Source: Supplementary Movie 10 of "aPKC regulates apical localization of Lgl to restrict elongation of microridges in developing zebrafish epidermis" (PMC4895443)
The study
The authors examine microridges, actin-based protrusions on the apical surface of the periderm (the outermost epidermal layer) in zebrafish embryos, and test whether the cell polarity regulators aPKC and Lgl, and non-muscle myosin II, affect them.

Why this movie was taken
It is the wild-type member of a pair of faster time-lapses at 21 hours post fertilization; the other condition is an apkc morpholino knockdown, not shown here. According to the paper's methods, live-imaged peridermal cells express LifeAct-TagRFP, which labels F-actin, from an injected plasmid; here the signal is shown in grey, brighter meaning more label. Single panel: a 100 x 75 pixel area cropped from Supplementary Movie 9 and enlarged 3.2 times, so individual pixels are coarse. Confocal imaging, 2 frames per minute (30 s apart), 100 frames, so about 50 min if no frames were dropped; played at 6 frames per second. No clock or scale bar is visible in the first and last frames; physical scale is not given.

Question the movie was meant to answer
How do the actin-labelled microridge structures on wild-type peridermal cells behave over minutes at this stage, in shape, size, position and contact with one another?

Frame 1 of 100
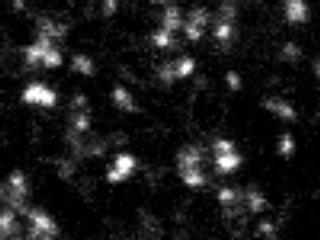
The periderm cell seen here is an outermost epidermal cell whose apical cortex organizes F-actin into protrusions. In mature zebrafish periderm, these are long, winding microridges, built largely of branched, Arp2/3-dependent actin and thought to help hold mucus and store surface membrane. Other work indicates that ridges arise when short actin pegs coalesce, aided by actomyosin contraction that shrinks the apical surface. The polarity kinase aPKC and its antagonist Lgl set apical identity, so they could determine how far these structures grow; this wild-type cell supplies the baseline for that test.

At 21 hours the apical surface is at an early stage: LifeAct marks separate F-actin clusters, mostly round or slightly elongated, with no long ridges. Some are paired or two-lobed, such as the bright cluster in the lower part of the close-up, which could be neighbours fusing, one structure dividing, or two merely lying close together. Fainter, diffuse patches beside the bright ones may be actin assembling, disassembling or lying slightly out of focus. Brightness suggests that filament content differs among clusters, although protrusion height also affects it. A single frame cannot show turnover; the following minutes should reveal whether these units persist, move, elongate or join.

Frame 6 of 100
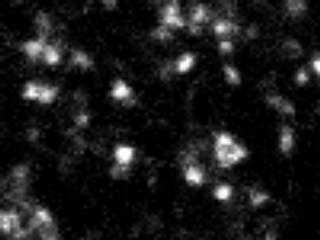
Over about two and a half minutes, the periderm cell remodels its apical actin cluster by cluster, while most clusters stay near their original sites. In the two-lobed cluster I singled out earlier, one lobe fades steadily and leaves a rounder unit, so local actin loss or retraction fits better than division into two lasting units. The larger pair to its right instead becomes a linked, ring-like cluster with a dimmer centre, showing that contacts can also strengthen or rearrange.

Elsewhere, some clusters brighten as others dim. Near the upper group, a small spot first extends from a cluster and then looks separate, while another emerges near the right edge. Neighbours changing in opposite directions argue against bleaching or a uniform focus shift. Probably, local filament assembly and disassembly compete within each protrusion, although height changes could contribute. No long ridge has formed.

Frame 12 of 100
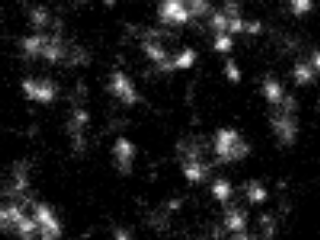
Over these three minutes the periderm cell redistributes F-actin both within clusters and between them, starting new foci while others decline. Beside the bright upper-central cluster, a faint haze gives way to a dim arc and then a distinct second focus, joined to its neighbour by weaker signal. The new focus seems to build up in place rather than travel in, so local polymerization probably makes this contact; whether it is a lasting fusion is still open.

To the lower left of that pair, a compact cluster stretches into a short oblique rod as its peak dims and its tail gains actin, an elongation along one axis without a partner. The ring-like cluster loses much of one side, so its linkage was unstable. The upper-left pair fades steadily, while new foci appear near the lower right and one brightens at the right, again favouring local turnover over bleaching. These are short, changeable links, not yet ridges.

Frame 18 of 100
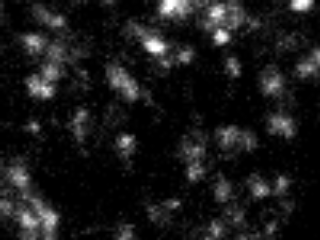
The periderm cell shifts actin from one partner of a contact to the other, which answers the question left open at the upper-central pair: so far it is not a lasting fusion. The newer focus brightens steadily for about two minutes and then stays strong, while its older neighbour fades and the bridge shrinks to a small spot. Neither centre travels toward the other, so local assembly and loss fit better than one cluster sliding into its partner. Competition for a shared pool of actin or nucleators could link the two changes, but independent turnover would look the same.

The oblique rod behaves differently, lengthening slightly and keeping its orientation, so a short elongated form can last for minutes. Elsewhere, a diffuse patch at the right condenses into a compact cluster, a new focus appears beside a lower-right one, and the former ring dims into a loose two-lobed patch. Protrusions are still gained and lost in place, without forming long ridges.

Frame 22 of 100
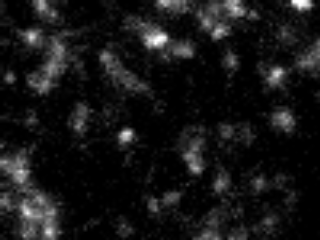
The periderm cell now draws some actin clusters into longer forms. The oblique rod extends at both ends over about two minutes, becoming longer, thinner and dimmer. A faint streak already lay ahead of its lower end, and part of it fills in, so the rod probably grows by assembly along a pre-existing track of weak cortical actin. Its lower peak brightness suggests that actin is spread along the axis rather than simply added, though reduced height could look the same.

At the upper left, a diffuse patch gains signal and links with the lobed cluster below it, making a continuous curved band by filling the gap rather than by the clusters travelling together. Whether it lasts is untested. Meanwhile the former ring briefly opens into an arch and then nearly disappears, and the lower-right pair fades. In the upper-central pair, the older partner broadens toward its brighter neighbour, so its decline was not final.

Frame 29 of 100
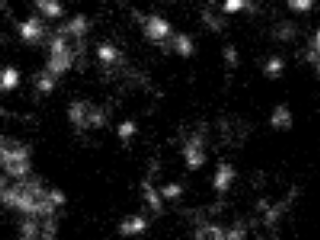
The periderm cell loses both of its longest actin forms within three and a half minutes, so elongation at this stage is reversible. The oblique rod fades from its lower end first, over about two minutes. Only then does its upper end sharpen, within about a minute, into a bright round focus, leaving a faint trail. Since the loss comes before the brightening, this looks more like disassembly followed by fresh assembly at one end than like the whole rod sliding inward, although a local rise in height could contribute.

The curved upper-left band, whose persistence was untested, breaks into beads: its lower tip condenses into a compact focus while the upper part broadens, with only weak signal between them. The links probably lack whatever stabilizes mature ridges.

Meanwhile the small spot at the left brightens strongly, a two-lobed focus forms near the bottom, and the diffuse upper-right cluster largely disappears. The upper-central partners stay distinct, without merging.

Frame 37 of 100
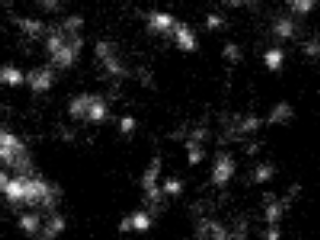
The periderm cell rebuilds some of the links it lost, so contacts between actin clusters can return at the same place. The bright focus left by the oblique rod dims over about two minutes, then actin extends again down the faint trail, restoring a short, dim rod along the old axis. The cortex there probably retained filaments or nucleators that guide reassembly, though spreading of actin from the focus could contribute. The upper-central partners reconnect within about two minutes and stay linked but two-peaked, a longer contact rather than a full merger.

Near the bottom, a faint angled streak fills into a bright rod within about 90 seconds, then dims without merging with the compact spot beside it, so proximity alone does not ensure fusion. A weak actin ring with a dim centre, carried into view at the bottom edge as the whole cell slides slowly upward, keeps its form through these four minutes while brighter clusters come and go. Meanwhile, the broad lower-left patch concentrates actin in a bright focus, new foci arise at the top and lower right, and a bright upper-left cluster disperses. Gain and loss still coexist, without a long ridge.

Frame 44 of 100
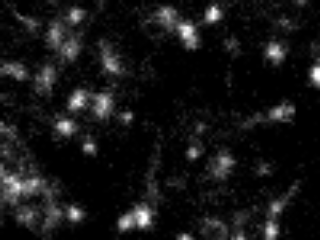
The periderm cell keeps starting new actin clusters, even in cortex that had little label. Below the left-centre cluster, a faint haze condenses within about a minute into a compact focus that keeps brightening. A second focus appears beyond it, and only then does a thin bridge join them, weakening again within about 30 seconds. Since the second focus came before the bridge, local nucleation fits better than budding. The cluster above separates into two foci, so a contact can also be undone by losing the actin between its lobes.

Some clusters carry thin extensions: at the right, a diffuse patch brightens at the end of a faint streak, and the lower-right cluster keeps a thin arm for minutes. These are probably low actin tracks, which might guide later links.

Near the bottom, the angled rod thins to a faint streak and the compact spot beside it vanishes, never having fused. The broad lower-left patch also dims as a new focus forms at its edge. No long ridge has formed.

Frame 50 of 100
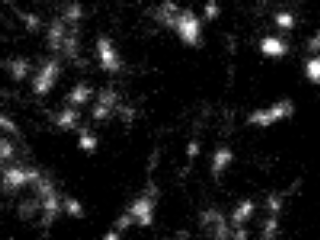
The periderm cell turns a faint actin track into a short rod, which supports the earlier guess that such tracks can guide elongation. At the right, the streak beside the cluster fills over about two minutes, starting next to the cluster, until the newly filled end is nearly as bright as the original focus. The cluster's peak also dims early on, so actin may redistribute along the track as well as assemble there. A track is not sufficient, though: the thin arm at the lower right persists, slightly dimmer, without filling, and the streak near the bottom stays weak.

The broad lower-left patch gathers its diffuse actin into a beaded arc that reaches toward the compact focus at its edge, but a dim gap remains. At the upper left, a diffuse patch sharpens into a short rod. Elsewhere, a bright focus appears at the upper right within about a minute, while most of the left-centre group fades as its lowest member brightens, so turnover remains local.

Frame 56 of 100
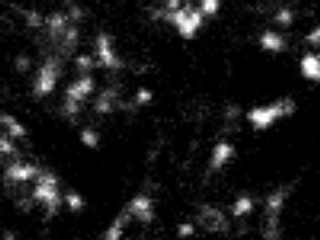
The periderm cell now gathers actin from extended forms back into foci, so a filled track is no more permanent than the earlier links. The rod at the right keeps most of its length, but within about a minute its lower, newly filled end starts to outshine the upper, original one, and the bias grows until the upper end is dim. At the lower left, the arc is briefly almost continuous, then blurs, and within about two minutes its lower part condenses into a broad bright cluster. The compact focus beside it still does not join. Local contraction could gather actin this way, but so could unequal assembly and loss.

Beside the left-centre group, a new focus arises in dark cortex ahead of a faint haze and strengthens in place. Within that group, two foci touch, then the upper elongates as the lower fades. The upper-central cluster instead becomes forked, and its small neighbour brightens beside it, a possible new contact. A small central spot vanishes.

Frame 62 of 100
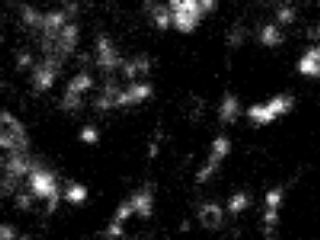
The periderm cell again extends actin along faint tracks, and one shortened form recovers. At right-centre, a focus with a barely labelled tail first gains a small focus at the tail's far end, within about a minute. The stretch between them then fills, making a short even rod a minute later, while the original peak dims. The rod then looks beaded, so the filling is uneven, and redistribution along the track probably accompanies new assembly. In the bright rod at the right, the dim upper end regains actin without the rod changing place, so its earlier fading was not irreversible collapse.

The new focus beside the left-centre group links to the haze behind it within about a minute, making a short oblique rod that persists, so a focus can arise first and connect later. At the lower left, the broad cluster sharpens as the arc's upper part fades. The compact focus beside it brightens too, yet the gap remains.

An isolated focus brightens and then partly dims without any neighbour, so contact is not needed for turnover. A fresh focus also condenses from haze beside the upper-central cluster, on the side away from its earlier small neighbour. Near the bottom, the weak ring seen since it entered view keeps its dim centre. Having lasted more than fifteen minutes, it outlives most of the foci, though what it encloses is unclear.

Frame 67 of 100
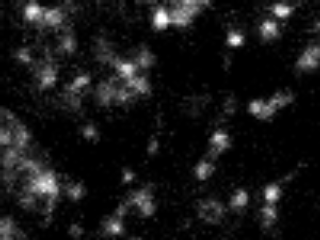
The periderm cell concentrates actin at both ends of a recently filled track, so filling need not produce a uniform ridge. In the right-centre rod, the tail first weakens, then its far tip brightens within about a minute, leaving two foci joined by a dim bridge. Local assembly at the tip, with loss between, probably explains this, although contraction toward each end could contribute. In the diffuse left-centre group, one point more than doubles in signal within two minutes, making a strong focus out of haze.

Beside the upper-central cluster, the newest neighbour, not the small one that brightened earlier, gains actin steadily over about two minutes as the large cluster dims. The two become linked by a weak bridge but do not merge; the large cluster is partly cut off by the edge of view. At the upper right, haze condenses into a bright focus at one end of a faint streak while the diffuse cluster near its other end fades; a link between the two is only a guess.

The bright rod at the right dims but keeps its outline, so shape can outlast actin content. The compact focus at the lower left fades, never having joined its neighbour. The small ring has a weaker, looser rim for a while but keeps its dim centre.

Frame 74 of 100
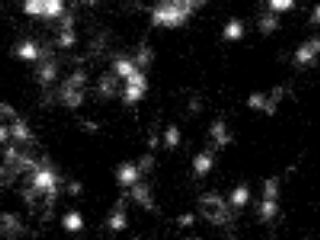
The periderm cell starts strong foci in nearly unlabelled cortex and links others over three and a half minutes. Beside the faint central spot, a focus absent two and a half minutes earlier appears and brightens in place, while an isolated spot near the lower left becomes intense within about two minutes. Neither has a bright parent, so local nucleation fits better than budding.

In the diffuse left-centre group, actin spreads from the strong focus into a beaded curved band in the last minute while the haze on its left weakens; assembly or contraction could do this. The upper-central partners, earlier unmerged, lose the dip between them in the last minute and now form one broad cluster, the strongest candidate for fusion so far. Its durability is untested, and part of it lies beyond the edge of view.

In the right-centre rod, dominance passes from the upper to the lower focus, with only a weak bridge. The bright rod at the right finally loses actin at its upper end, so its shape was not stable. The small ring's rim brightens again around its dim centre, so the structure persists while its actin content varies.

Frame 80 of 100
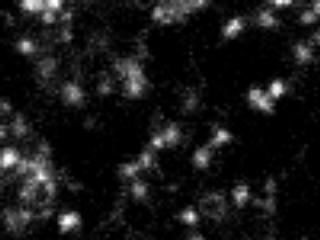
The periderm cell links several small actin foci into a beaded chain, the longest aligned form in several minutes. In the lower-central group, a faint streak and weak intermediate spots gain actin over about two minutes, bridging two established foci that keep their places while the brighter, lower one dims. Local assembly between neighbours, probably with some redistribution, fits better than pegs migrating together; this resembles an early step of peg coalescence, but its durability is untested.

Other linkages remain unstable. The beaded band at left-centre smooths into a continuous arc, then blurs and dims, while haze to its left condenses into a focus. The broad upper-central cluster stays blended for only about two minutes, then dims and shows two weak peaks again, so the visible part did not fuse lastingly.

At the right, a new focus arises on a faint arm, then the adjoining cluster brightens. In the right-centre rod, the bridge strengthens and dominance returns to the upper end, another reversal.

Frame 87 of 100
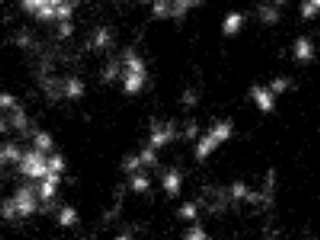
The periderm cell assembles a continuous actin strand at the lower left, then breaks it into clusters, so even a branched linkage lasts only a minute or so. The bright left focus feeds into a thin, bent band that sharpens within a minute. The band then blurs and thickens, and over the next two minutes actin gathers into a broad cluster with compact foci around it, while the original focus dims. Local contraction could bead a strand this way, as could uneven assembly and loss.

The right-centre rod takes the opposite course: its bridge fills within a minute and stays filled, leaving a short rod with nearly even actin. After its repeated reversals, this is its most uniform state so far.

The beaded chain keeps its alignment but dims without consolidating. Beside its lower end, a barely visible spot grows in place into a strong focus. What remains in view of the upper-central pair dims further as two separate spots. The small ring, visible for close to half an hour, finally blurs into haze, so it was long-lived but not permanent.

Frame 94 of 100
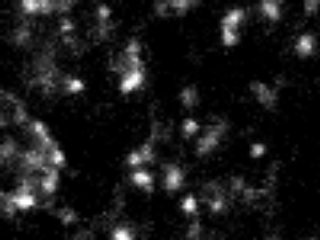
The periderm cell relinks actin at the lower left, where the earlier strand had broken into clusters. Over about two minutes the gap between two foci along the group's outer edge fills, making a curved band, while the broad central cluster dims and a separate lower focus brightens. The band then narrows but persists to this frame. Assembly along the edge, probably with redistribution from the centre, could explain this; the edge is the margin of an actin-rich patch inside one cell, since the cell's borders lie well outside this view.

In the left-centre group, the remnant of the earlier arc concentrates actin at its lower end, which becomes one of the brightest foci in view and stays so. At the upper right, a round focus elongates within about two minutes and gains a second lobe of similar brightness. Because the first lobe extends before the second becomes distinct, this looks more like outgrowth than capture of a neighbour.

The right-centre rod, recently at its most uniform, loses actin steadily while keeping its outline, so uniformity did not confer stability. A faint spot beside it brightens sharply, and a new focus arises in dark cortex farther right. The beaded chain fades at its upper end as its lower foci strengthen, again falling short of a ridge.

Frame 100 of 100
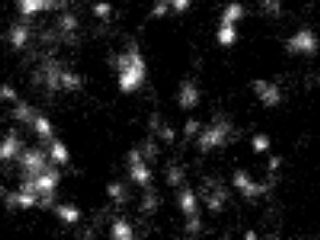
In these last three minutes, the periderm cell again breaks a linked actin form into separate foci. The curved band at the lower left loses signal between its two peaks while both brighten in place, so its persistence was brief. Within the same group, the bright lower focus fades as its neighbour brightens in the final minute. Just outside it, a faint patch turns into a strong focus within about 30 seconds, probably by rapid local assembly, though a rise in height could contribute.

At the lower right, faint cortical actin fills into a short bent rod within about 90 seconds, and a separate spot then sharpens beyond it, extending the arc without clearly joining it. The upper-right pair stays linked, but its lower lobe becomes dominant.

Across the whole movie, this wild-type surface stays in a dynamic, peg-like state. Foci form, elongate, link and separate near sites that are roughly fixed to the cell, while the cell itself slides upward by more than a quarter of the height of this view. No long ridge stabilizes. In other work, keratin filaments are absent from pegs at 19 hours and later stabilize ridges (PMC7535935), so a missing scaffold is one candidate for what limits elongation; the aPKC knockdown comparison tests another.

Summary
The periderm cell continually builds and dismantles F-actin protrusions on its apical surface, probably by local assembly and loss, with some redistribution or contraction. At the start, LifeAct marks mostly round or short clusters. By about 10.5 min one has stretched into an oblique rod and others have linked into a curved band, but by 14 min the rod has shrunk to a focus and the band has broken into beads. By about 24.5 min actin has filled a faint track into another rod, whose original end later fades, recovers and fades again. By 36.5 min strong foci have arisen in nearly unlabelled cortex and the upper-central partners have blended at the edge of view, but they show two peaks again within about two minutes. A beaded chain at 39.5 min and a curved lower-left band at 46.5 min also fail to mature. At 49.5 min the surface is still peg-like. Total signal falls by about a quarter over the first 16 min and then partly recovers, so steady bleaching does not explain the losses.

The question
Wild-type structures at this stage are short, dynamic, peg-like protrusions. They change from round to rod-like, forked or beaded, and lengthen and shorten within minutes. The whole cell slides upward by more than a quarter of the view's height, its border moving at a similar rate. Measured relative to the cell, tracked foci move only about a third of a cluster width in roughly 11 min. With the slide removed, the actin pattern loses half its correlation in about 10 min, and little of the starting pattern is left at the end. Contacts form mainly as gaps fill with actin, and usually come apart again; some neighbours never join. Frames 22 and 29 show elongation and reversal, 50 and 56 track filling and uneven loss, and 74 to 80 an apparent fusion that separates. The paired knockdown close-up, in contrast, shows long continuous ridges, so LifeAct and this imaging can reveal them where they exist. The movie answers the behavioural question clearly for this part of one cell's apical surface, but absolute size and height only partly, and by itself it cannot show what aPKC does.

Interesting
First, faint tracks often precede rods, and the oblique rod partly returns along its old axis (frames 29 to 37). A track does not always fill: the thin lower-right arm persisted for minutes without becoming a rod. Retained filaments or nucleators could guide regrowth. In other work at 19 hours, periplakin often forms longer, more continuous structures than the actin pegs (PMC7535935), so it could mark such tracks. I am moderately confident of the pattern, less of the cause. Imaging periplakin and Arp2/3 with LifeAct, then inhibiting Arp2/3 acutely, would test it.

Second, some linked foci trade brightness, as in the upper-central pair and right-centre rod. This is not a general rule here: neighbouring foci about one cluster width apart changed together slightly more often than oppositely. Competition for actin or nucleators may act within particular contacts, but chance independent turnover remains a good explanation; confidence is low. Photoactivating actin in one partner would distinguish these.

Third, a small weak ring with a dim centre comes into view at the bottom by about frame 26 and stays recognizable until about frame 82, some 28 min, moving up with the cell. Its rim varies in brightness, yet it outlasts most tracked foci, whose median lifetime above threshold was about 5 min. It might be a membrane cup, actin around a vesicle, or several pegs in a circle. Its persistence is clear in this one example; its identity is not. Faster three-dimensional imaging with membrane and endocytic or exocytic markers would help.

